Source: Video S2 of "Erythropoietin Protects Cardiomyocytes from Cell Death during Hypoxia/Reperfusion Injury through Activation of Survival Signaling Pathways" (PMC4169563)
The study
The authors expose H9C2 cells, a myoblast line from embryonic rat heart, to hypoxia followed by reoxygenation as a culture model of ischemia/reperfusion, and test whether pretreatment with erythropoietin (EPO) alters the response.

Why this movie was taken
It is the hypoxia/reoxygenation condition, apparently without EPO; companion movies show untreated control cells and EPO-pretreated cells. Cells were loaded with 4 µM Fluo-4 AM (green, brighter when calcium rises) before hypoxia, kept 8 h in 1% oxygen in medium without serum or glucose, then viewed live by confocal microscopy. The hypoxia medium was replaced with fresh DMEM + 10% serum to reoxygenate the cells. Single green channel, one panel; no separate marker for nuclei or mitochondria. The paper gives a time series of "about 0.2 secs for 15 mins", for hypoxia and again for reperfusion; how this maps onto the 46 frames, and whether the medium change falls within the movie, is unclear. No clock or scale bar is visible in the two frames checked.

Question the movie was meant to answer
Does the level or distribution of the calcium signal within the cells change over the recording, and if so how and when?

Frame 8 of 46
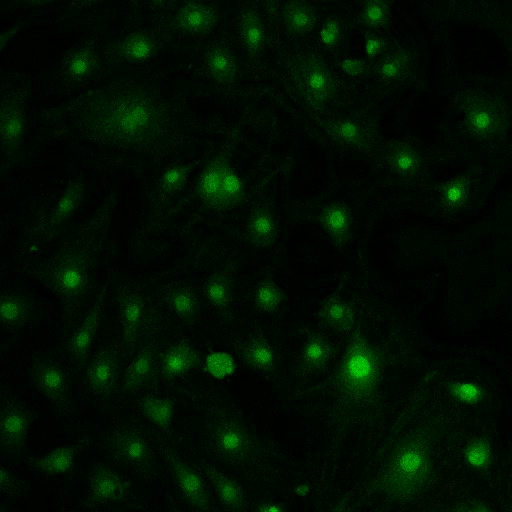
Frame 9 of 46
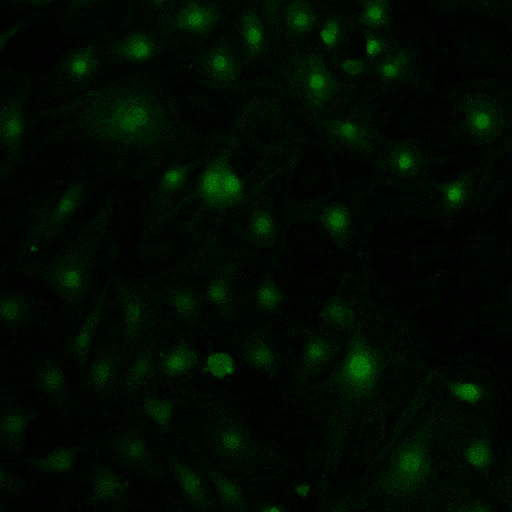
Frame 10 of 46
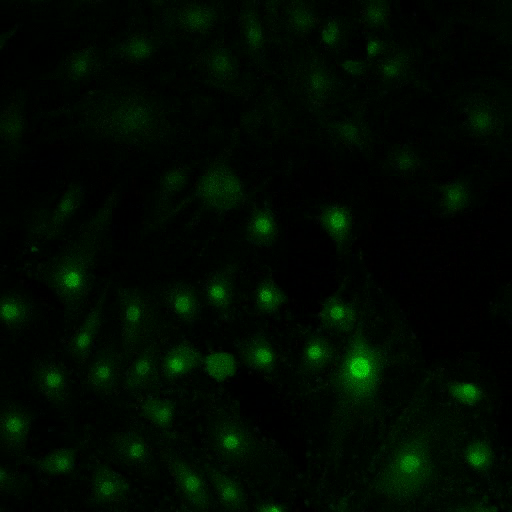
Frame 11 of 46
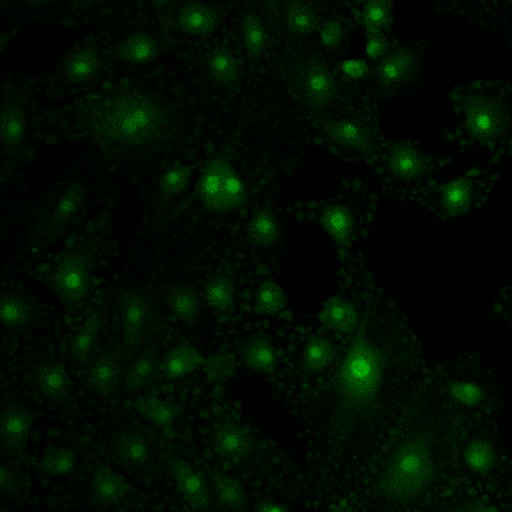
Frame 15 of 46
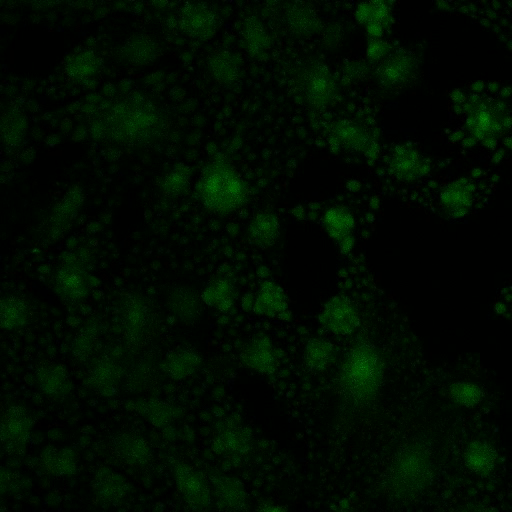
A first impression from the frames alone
Field-wide blebbing begins within about one scan of the haze drop. Seen: the haze between cells drops partway through the frame 10 scan. Cells scanned after that point already carry tiny round bodies, and by frame 11 the bodies cover the field. Nuclei are sharp in the same images. Inference: the latency is about one scan or less, which suits a physical trigger (osmotic step, shear, sudden pH or ionic change) better than a slow reoxygenation pathway such as gradual mitochondrial failure. If so, part of the 'reperfusion' response may be a response to the exchange itself. The medium change is inferred, not shown.

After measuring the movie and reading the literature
Heart-cell blebs start as replacement medium apparently arrives
In one movie, all 51 measured heart-derived cells developed round bodies, probably membrane blebs, within about one image scan of an abrupt optical change that looks like fresh liquid arriving, which raises but does not prove the possibility that the liquid change itself contributes to the "reperfusion" damage.

The limits come first. Nothing here tests the cause: exchange time, scan period, osmolarity and sham exchanges are all missing, and there is one no-EPO movie.

In it, heart-derived cells that spent eight hours without oxygen, serum or glucose are apparently given fresh medium during a scan. The paper states the replacement but no frame. Partway down frame 10 the signal between cells drops to background, and dimmed nuclei recover within some twenty-five scan lines. From about there down, thin cytoplasm breaks into small round bodies. Around individual nuclei the pattern exceeds a pre-event threshold in 2 of 51 cells in frame 9, 23 in frame 10 (17 of 21 at the bottom of the field, 1 of 16 at the top) and all 51 in frame 11. Its strength climbs smoothly from the bottom of one scan to the top of the next, so it follows time and not place. The fitted start lies beside the front, but its uncertainty also covers earlier rows: 'within about one scan' is supported, a zero delay is not.

Drift is negligible and nuclear width nearly steady, so gross refocus is unlikely, though the dimming of nuclei just before the front is unexplained. The bodies are about a third of a nucleus wide or more. I read them as plasma-membrane blebs; no marker proves it.

The first reader's observation therefore stands, while its inference of a physical trigger remains open. If the movie spans 15-30 minutes, a scan could last 20-40 seconds, enough for oxygen, pH or calcium to act.

One clue favours handling. The 'haze' is not uniform: bands parallel to cell edges drift and reverse, then vanish with the front. They resemble interference fringes of a thin liquid film, which would make returning liquid an osmotic step. This rests on a few grey levels in a compressed file. 

One clue goes the other way. The EPO movie has its own abrupt event, with no bodies visible, as biological protection would predict; but it also lacks the bands, and a seeding test shows that weak bodies there would escape measurement. The untreated control has no event. In the paper's Figure 5, reperfused cells look spread and without such bodies, so the response is not universal in this laboratory's cells.

The paper reads the change as mitochondrial rupture at the start of reperfusion, and its Fluo-4 figure shows endpoints only. Fast blebbing after a solution step is known in HeLa cells. What is new is the timing, the count and the bands: a caution about one recording, and a reason to run matched exchanges.

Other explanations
Percentages overlap, because causes can combine. 
1. Fast oxygen, pH or calcium injury carried by the medium: about 40%. For: EPO cells show no visible bodies after their event, as a biological protection would predict. Against: no resolvable delay, but the delay is not resolved well.
2. Shear or touch: about 10%. For: abrupt. Against: static, field-wide bodies, displacement at most 0.4 px.
3. Focus change revealing existing bodies: about 8%. For: nuclei dim before the front (to 0.48 in the lower field in frame 9, 0.39 in the upper field in frame 10), unexplained; z was not recorded. Against: graded growth over frames 10-13, half-width nearly constant.
4. Swollen mitochondria (authors' general reading): about 8%. Against: bodies are about a third or more of a nuclear diameter and fill thin cytoplasm to the cell edge. No marker to settle it.
5. Gain or compression: under 3%. A gain-like jump occurs at frames 41-42, but cannot make a persistent local pattern.
6. Light damage: about 3%. Against: start coincides with the front; S1 is stable over 116 frames.

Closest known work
Nearest paper opened: the source, PMC4169563: same movie, immediate change at reperfusion, read as mitochondrial rupture. Left as new: the timing against the front, the 51/51 count, the likely bleb identity and the moving bands. 
PMC4395349 (opened in passages): HeLa cells bleb on adding cryoprotectant, membrane-cortex detachment seen at 10 s; same principle of a solution step causing fast blebs, but hyperosmotic and no hypoxia. 
PMC3758302 (opened in passages): ballooned blebs in cell lines, and beading of processes, under stress including hyposmotic stress and anoxia; neurons, no exchange timing. 
PMC5709380 (opened in passages): pressure-driven blebbing completes in about 10-20 s; speed only. 
PMC9219732 (opened in passages): H9c2 in hyperosmotic medium; no bleb passage found. 
PMC9792238 (abstract only): oxygen switched by gas, a possible design for the missing control. 
Ten searches found no paper timing blebs to exchange in H9c2 hypoxia/reoxygenation; older non-open literature was not covered.

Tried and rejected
Absolute blob counts: rise before the front with noise. Gradient sharpness: inflated by noise in dim frames, replaced by mean nuclear half-width. First frame-11 template: spurious 0.1-0.2 in frame 9, replaced by a baseline-removed frame-13 template with shifted nulls. Distance-from-edge band profile: first mask had holes; the filled one averages unequal bands, so individual fringe orders could not be counted. Exact front-to-bleb lag: bootstrap too wide. Numerical absence test in S3: cannot exclude weak bodies.

